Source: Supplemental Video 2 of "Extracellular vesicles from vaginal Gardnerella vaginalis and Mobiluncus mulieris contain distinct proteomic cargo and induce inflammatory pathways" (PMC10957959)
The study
The authors isolate extracellular vesicles (bEVs) from cultures of three vaginal bacteria, Lactobacillus crispatus, Gardnerella vaginalis and Mobiluncus mulieris, and test how human cervical and vaginal epithelial cells and immune cells respond to them.

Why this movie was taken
It is one of a set of live confocal recordings pairing each bEV type, or a culture-medium control, with each epithelial cell line. Here, human ectocervical cells (Ect1/E6E7) on a glass-bottom dish, stained with Abcam CytoPainter (green), received L. crispatus bEVs labelled with rhodamine B isothiocyanate (red; 10^9 per sample). It is a single merged-colour panel. The supplement says the video covers 30 min to 1 h of exposure; the methods state one image per minute for 30 min, played at 6 frames per second. The file has 46 frames, which does not match this, so the exact interval is unsure. No clock or scale bar is visible in the first and last frames.

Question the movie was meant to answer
Where is the red label relative to the green cells, and does its position or amount change during the recording?

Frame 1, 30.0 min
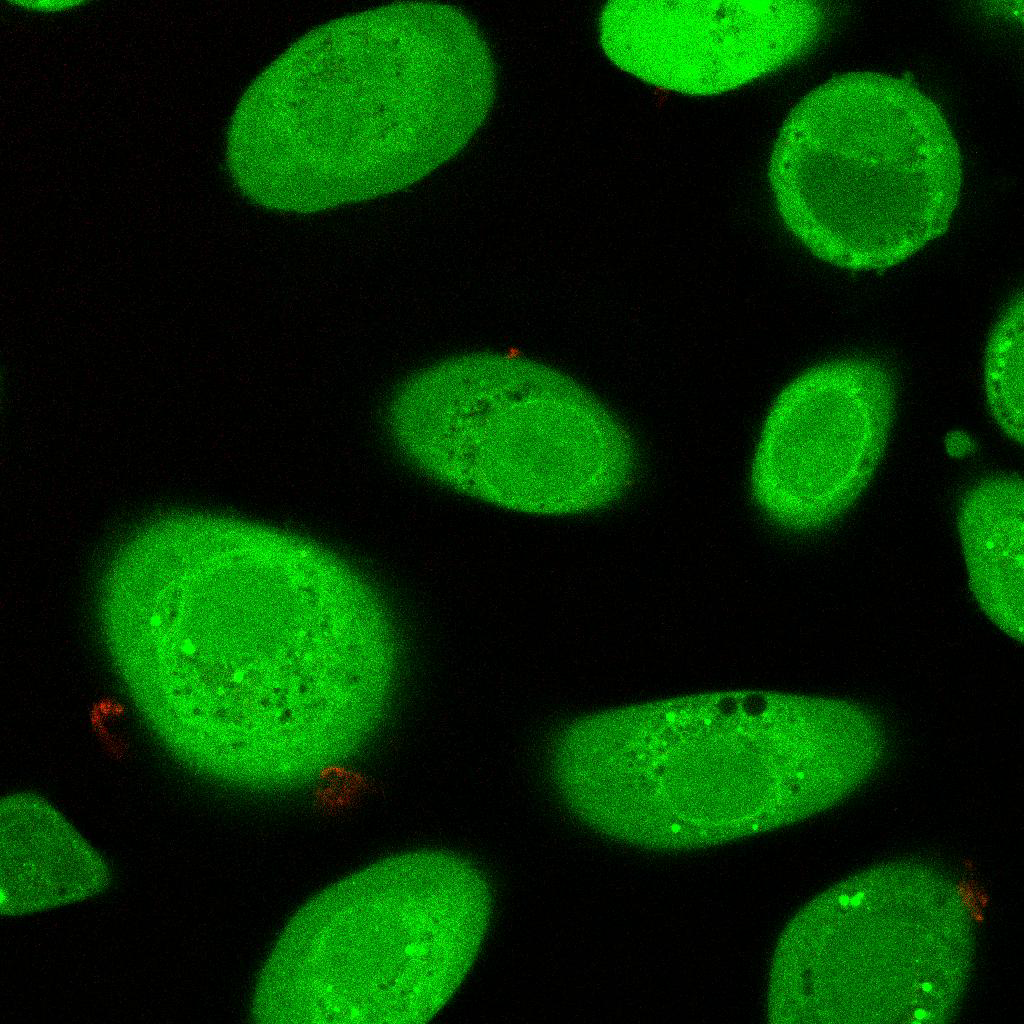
These are human ectocervical epithelial cells, immortalised with HPV E6/E7, meeting vesicles shed by *Lactobacillus crispatus*, a bacterium of the healthy vagina. Gram-positive vesicles bud from the cytoplasmic membrane and carry proteins, lipoproteins and nucleic acids. Vesicles of a related gut lactobacillus enter intestinal epithelial cells by dynamin-dependent, probably clathrin-mediated endocytosis; their lipoteichoic acid activates TLR2, but TLR2 did not seem to be needed for that entry (PMC8253831). Rhodamine marks vesicle amines, mainly on protein, so its position tests whether vesicles stay outside, attach or enter.

After about 30 minutes' exposure, most cells are smooth-edged and retain CytoPainter, suggesting largely intact membranes. The dye fills cytoplasm and nucleus, with a brighter nuclear rim in several cells, probably perinuclear membrane. Dye-excluding vacuoles and bright puncta crowd around some nuclei; the puncta are probably endolysosomes or lipid droplets. One cell has rounded up with small surface protrusions, perhaps through stress or detachment.

Rhodamine sits in a few patches at or just outside cell margins: two beside the largest cell, one on the lower-right cell's edge, a small spot on the central cell and a faint wisp under the top cell. Single vesicles are too small to resolve, so these patches are probably clusters, perhaps held on thin cell edges outside this optical section. No clear intracellular label is visible, although strong CytoPainter could mask weak signal in the merge.

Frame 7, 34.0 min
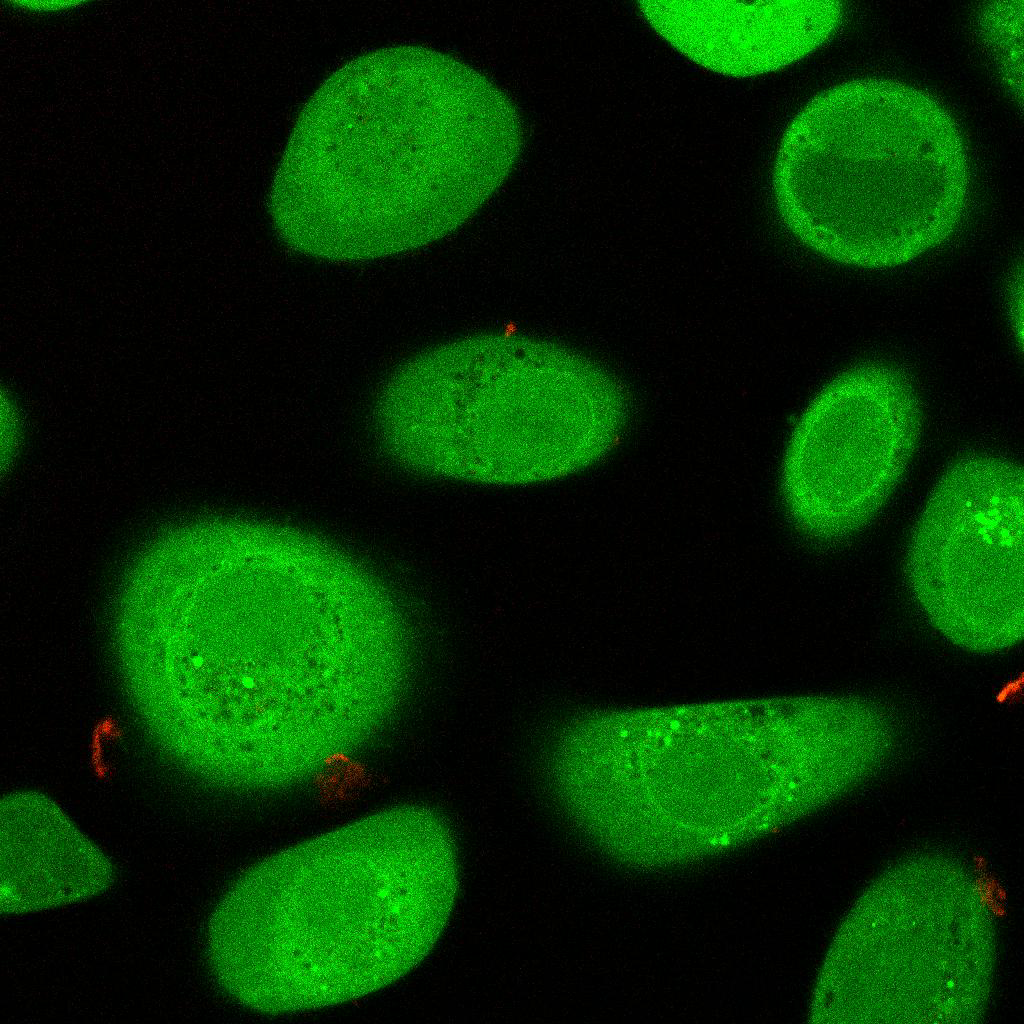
The epithelial cells are actively crawling and reshaping, and this helps show which vesicle clusters are attached. The upper-left cell shifts steadily and becomes blunter, while the lower cell and the one at the right edge also change position; moving in different directions argues against simple stage drift. Actin-driven protrusion and adhesion turnover probably power this.

The central cell's rhodamine spot travels with its margin, so that cluster is probably bound to the surface. Beside the largest cell, the lower patch barely moves, but the side patch slides by nearly a tenth of a cell diameter toward the dim triangular neighbour, further than the cell body shifts, and its gap from the body widens. It is therefore not fixed to the dish and may ride on a thin cell edge outside the section. A bright extracellular strand at the right edge appears only at the end, probably a cluster drifting in; it is not evidence of uptake.

In the lower elongated cell, two large vacuoles gradually fade from view as puncta rearrange, through shrinkage, fusion or movement out of focus. The rounded cell's margin has smoothed, so its protrusions are short-lived. Faint rhodamine specks recur among the largest cell's perinuclear vacuoles from about 30.7 min. They stand above the noise, so they may be real internal label.

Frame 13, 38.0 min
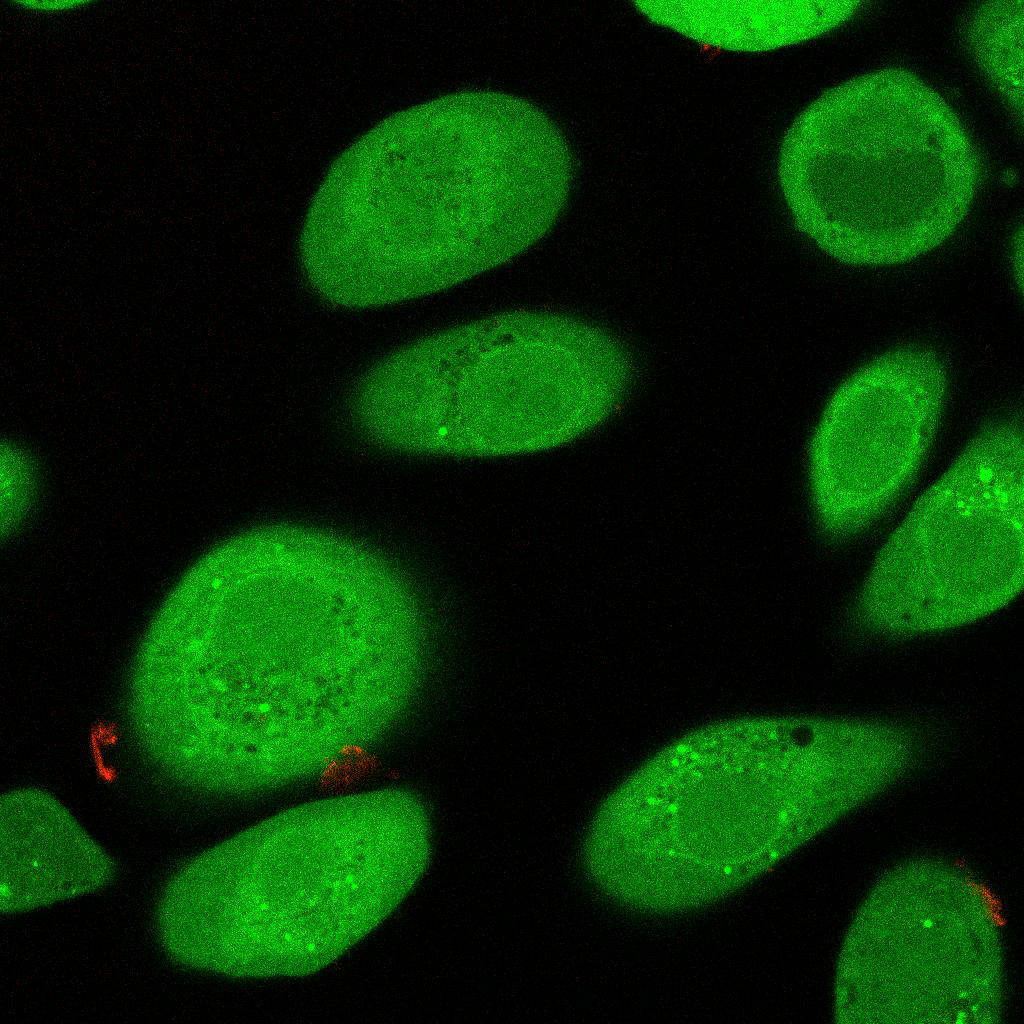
The crawling cells are now changing their contact with vesicle clusters. The central cell's rhodamine spot stops moving with the margin: the edge advances over it, it shrinks, and it is no longer distinct by about 36.7 min. Its old position now lies beneath or within the cell. Uptake could explain this, but so could coverage by the cell, masking by CytoPainter, detachment or loss of focus. A smaller, dimmer spot on the same cell's opposite margin keeps riding with it, so this cell can hold attached clusters.

The cell at the top does the reverse: as its edge retracts, a small rhodamine patch returns there from about 35.3 min, perhaps uncovered or left on a retraction fibre. The patches beside the largest cell persist, whereas the right-edge strand was gone within a frame, supporting drift.

Inside the largest cell, a distinct rhodamine spot sits among the perinuclear vacuoles from 34.7 min and stays there. Its persistence makes noise unlikely and an endosomal cluster plausible, though one section cannot exclude a cluster just above or below.

The right-edge cell extends a tapered process, probably actin-driven. In the lower elongated cell, a large vacuole becomes prominent again, through fusion, swelling or return to focus.

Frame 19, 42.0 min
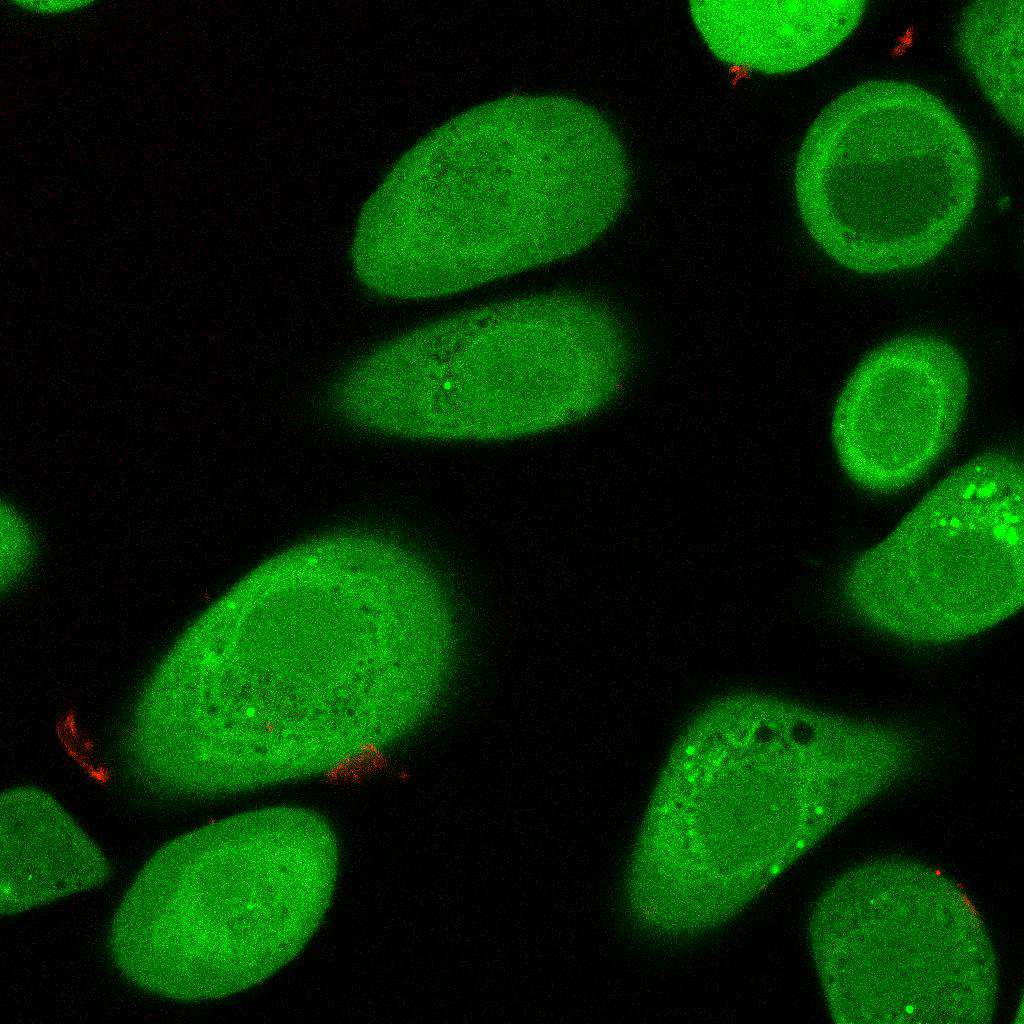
The crawling cells now show which vesicle clusters are attached to them. As the top cell's edge shifts, its growing rhodamine patch moves along, so this cluster is probably bound there, not simply left on a retraction fibre. The cell below the largest one pulls its near end away, but the patch between them stays beside the largest cell, ruling out the neighbour as its main anchor. The largest cell tapers toward the other patch, whose far end swings outward so that its gap from the body widens. That patch probably sits on a flexible, unseen lamellar edge pushed outward by actin.

The rhodamine spot among the largest cell's perinuclear vacuoles stays distinct throughout and moves slowly with them. It lies where CytoPainter is locally weak, as expected if label fills a small dye-poor compartment in this section. Endosomal uptake is therefore plausible, but no entry was seen, and a cluster indenting the cell from above or below remains possible.

The lower elongated cell regains a second vacuole, perhaps returning to focus. A small rhodamine spot becomes visible in its trailing lower corner from about 41.3 min.

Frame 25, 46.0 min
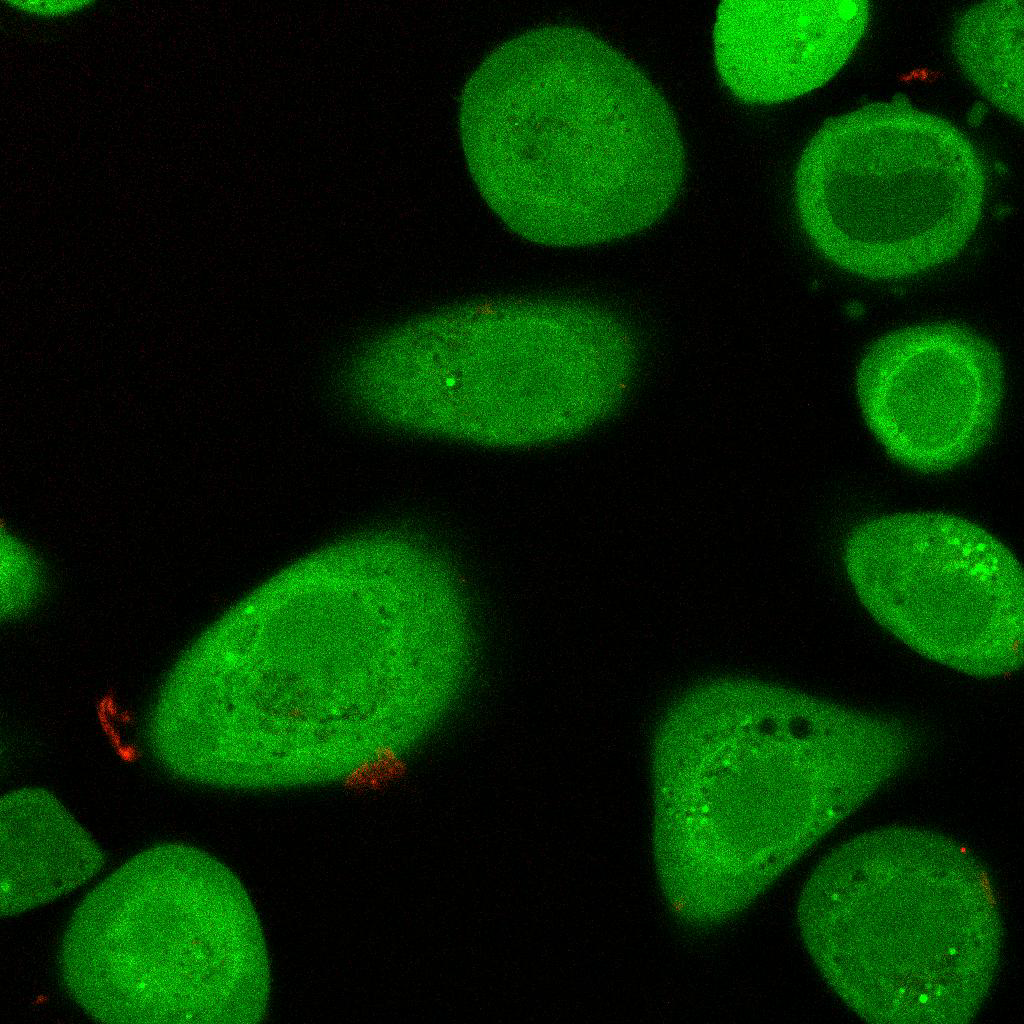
Several epithelial cells are rounding up and shortening, probably as adhesions release and cortical actomyosin tension pulls them in. The upper-left cell goes from elongated to nearly round as it moves upward and across, the lowest-left cell rounds while moving away from the largest cell, and the right-edge cell withdraws its tapered process.

The largest cell's two vesicle clusters end the interval moving with it, strengthening the case for attachment. The spot among its vacuoles dims around 44.7 min and is back by 46.0 min, still in a dye-poor place, which fits a compartment moving through the focal plane. A second small internal spot persists in the lowest-left cell from about 44 min. The lower-right cell also carries its marginal rhodamine along.

The top cell's patch shrinks sharply after 42.0 min as the cell's margin advances over it, and a dim remnant lingers on the edge until about 44.7 min. Coverage, loss of focus or uptake could each explain that. On the central cell, label reappears just inside the upper margin from about 43.3 min.

The long-rounded cell ends with a small bulge and dye-containing bodies around it, probably blebs or fragments. Its protrusions therefore recur or re-enter focus.

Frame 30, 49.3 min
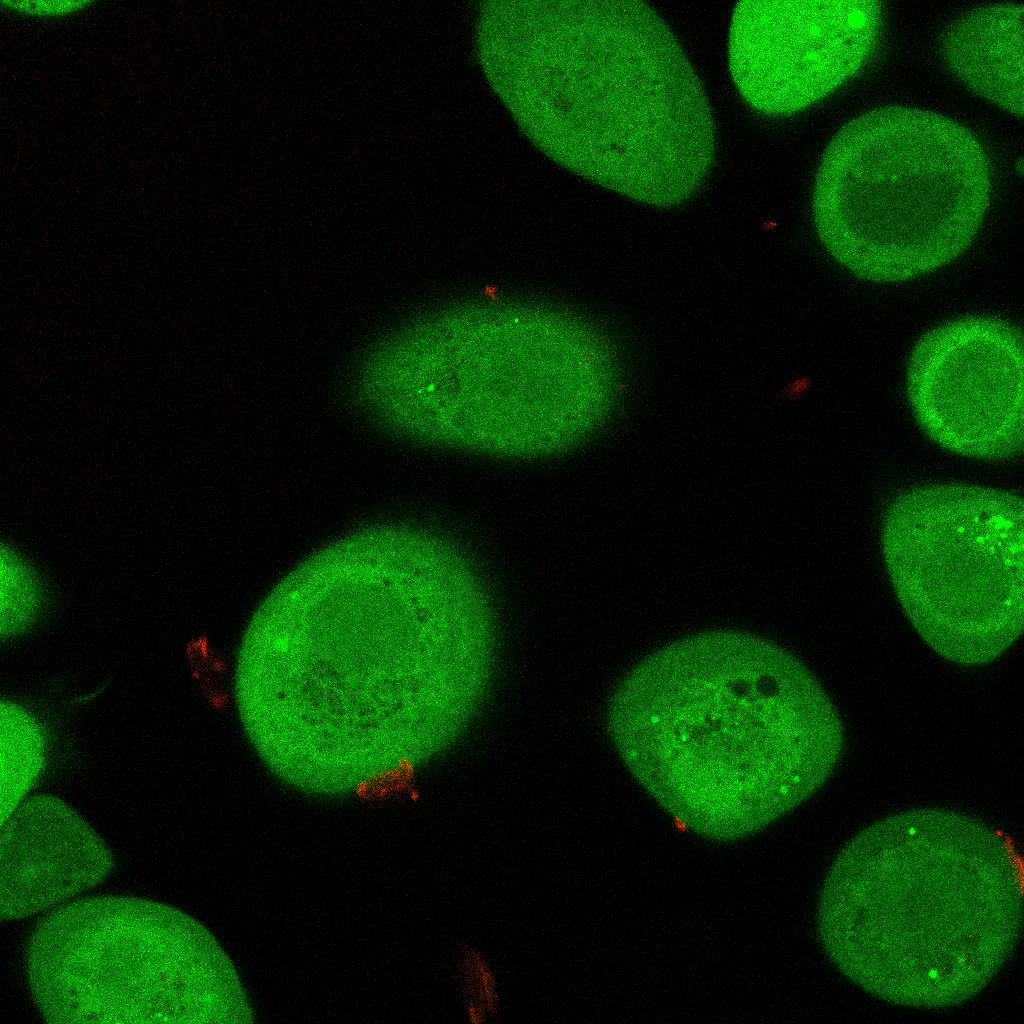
The cells keep rounding, and this now tests which vesicle clusters they carry. The lower cell with two large vacuoles pulls in its corners and changes from a triangle to a near-disc, mostly after 47.3 min, probably as adhesions release and cortical actomyosin contracts. A small rhodamine spot rides inward with one corner and grows more distinct, good evidence of surface attachment.

The largest cell also withdraws its tapered end. The patch beyond that end follows but keeps a gap, supporting an unseen lamella or retraction fibre as tether; the other patch stays on the margin. The internal spot remains among the vacuoles until about 48.7 min, then leaves view, which one section cannot tell from movement out of focus. The lowest-left cell keeps its own internal spot as it moves. On the central cell, label emerges from inside the upper margin to just outside it, so cover or masking can hide clusters without lasting internalisation.

A bright cell entering beside the dim triangular one sends a faint, flat CytoPainter veil ahead of it from about 47.3 min, with thin ridges, probably a ruffling lamella. It shows that these cells have thin edges that could carry clusters.

Other clusters appear and vanish between cells, probably suspended. The upper cell elongates again, so its rounding was reversible, consistent with motility rather than terminal detachment.

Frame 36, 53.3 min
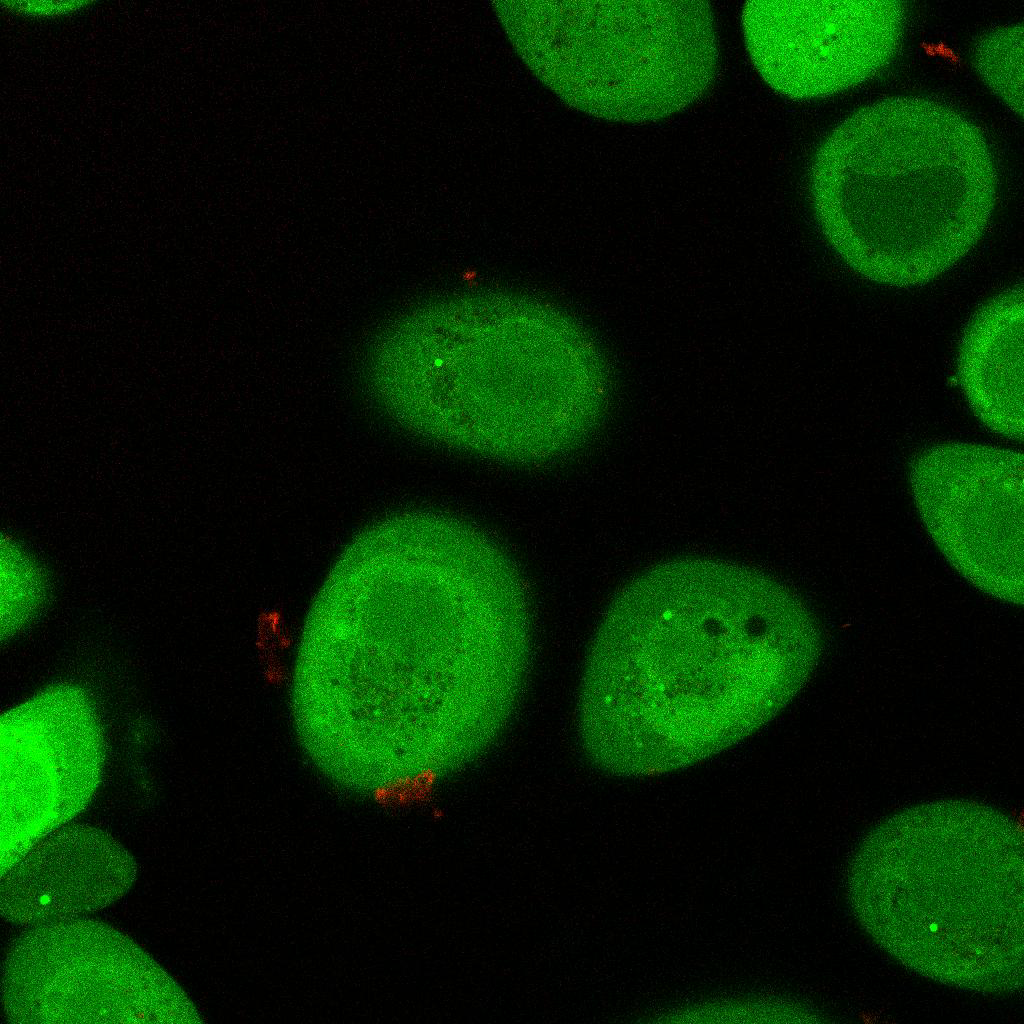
The cells are respreading and migrating after rounding. The cell with two vacuoles completes its disc by about 50.7 min, then re-elongates into a teardrop from 52.0 min while moving upward, probably as renewed actin protrusion and adhesion restore polarity. Its vacuoles persist, so rounding was a reversible motile phase. The rhodamine spot at its corner stays bright on the margin until 52.0 min, then dims as that edge extends but can still be traced there. The largest cell's patches remain bright, arguing against general bleaching, so partial cover or a shift in focus is likelier than loss.

The largest cell moves toward this neighbour and its side patch follows at a nearly constant gap, strengthening the case for a tether, while the other patch stays on the margin. The bright lower-left cell's faint veil widens ahead of it and shows changing ridges, direct support for thin lamellae mostly outside the section. The central cell withdraws its tapered end, but its rhodamine spot creeps away from that end and separates further from the upper margin; a thin lamella or independent movement is possible.

A large cluster sweeps across the gap between the lower cells, from the lowest-left cell's side toward the lower-right cell, and is gone by 52.0 min. Its steady travel shows that it is suspended.

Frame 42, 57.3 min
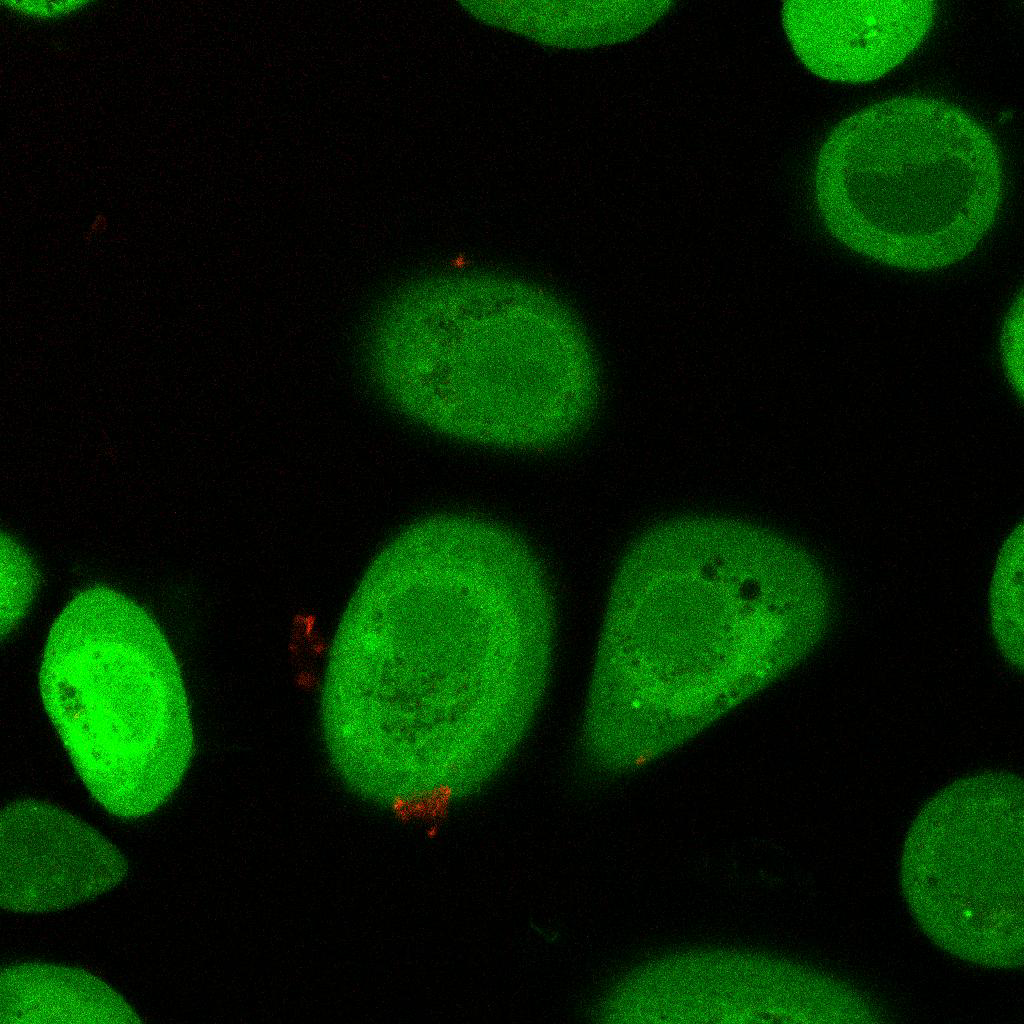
The epithelial cells keep crawling, and their visible vesicle clusters mostly travel with them at the edge instead of moving in. The bright lower-left cell moves toward the largest cell, rounding then elongating as it separates from its dim neighbour. Its faint CytoPainter veil stays ahead of it through most of the interval, with ridges that change from frame to frame, probably a ruffling lamella largely outside the section; this supports the unseen edges I proposed as tethers. A small rhodamine spot beside this cell's vacuoles is visible from about 54.7 min and travels with them, another candidate for endolysosomal label.

The largest cell advances away from its side patch, which is towed along at a nearly constant gap; the lower patch stays at the margin. The central cell's spot now moves upward with that cell as the gap narrows slightly, reviving a thin lamella as the link. A top-right cluster, changing shape, trails a departing cell out of view, perhaps attached.

The two-vacuole cell advances upward and stretches a tail, probably because rear adhesions release slowly. From about 55.3 min, the small rhodamine spot on the tail's margin brightens again; it had stayed faintly traceable there, so this cluster was not lost. No cluster is seen entering a cell.

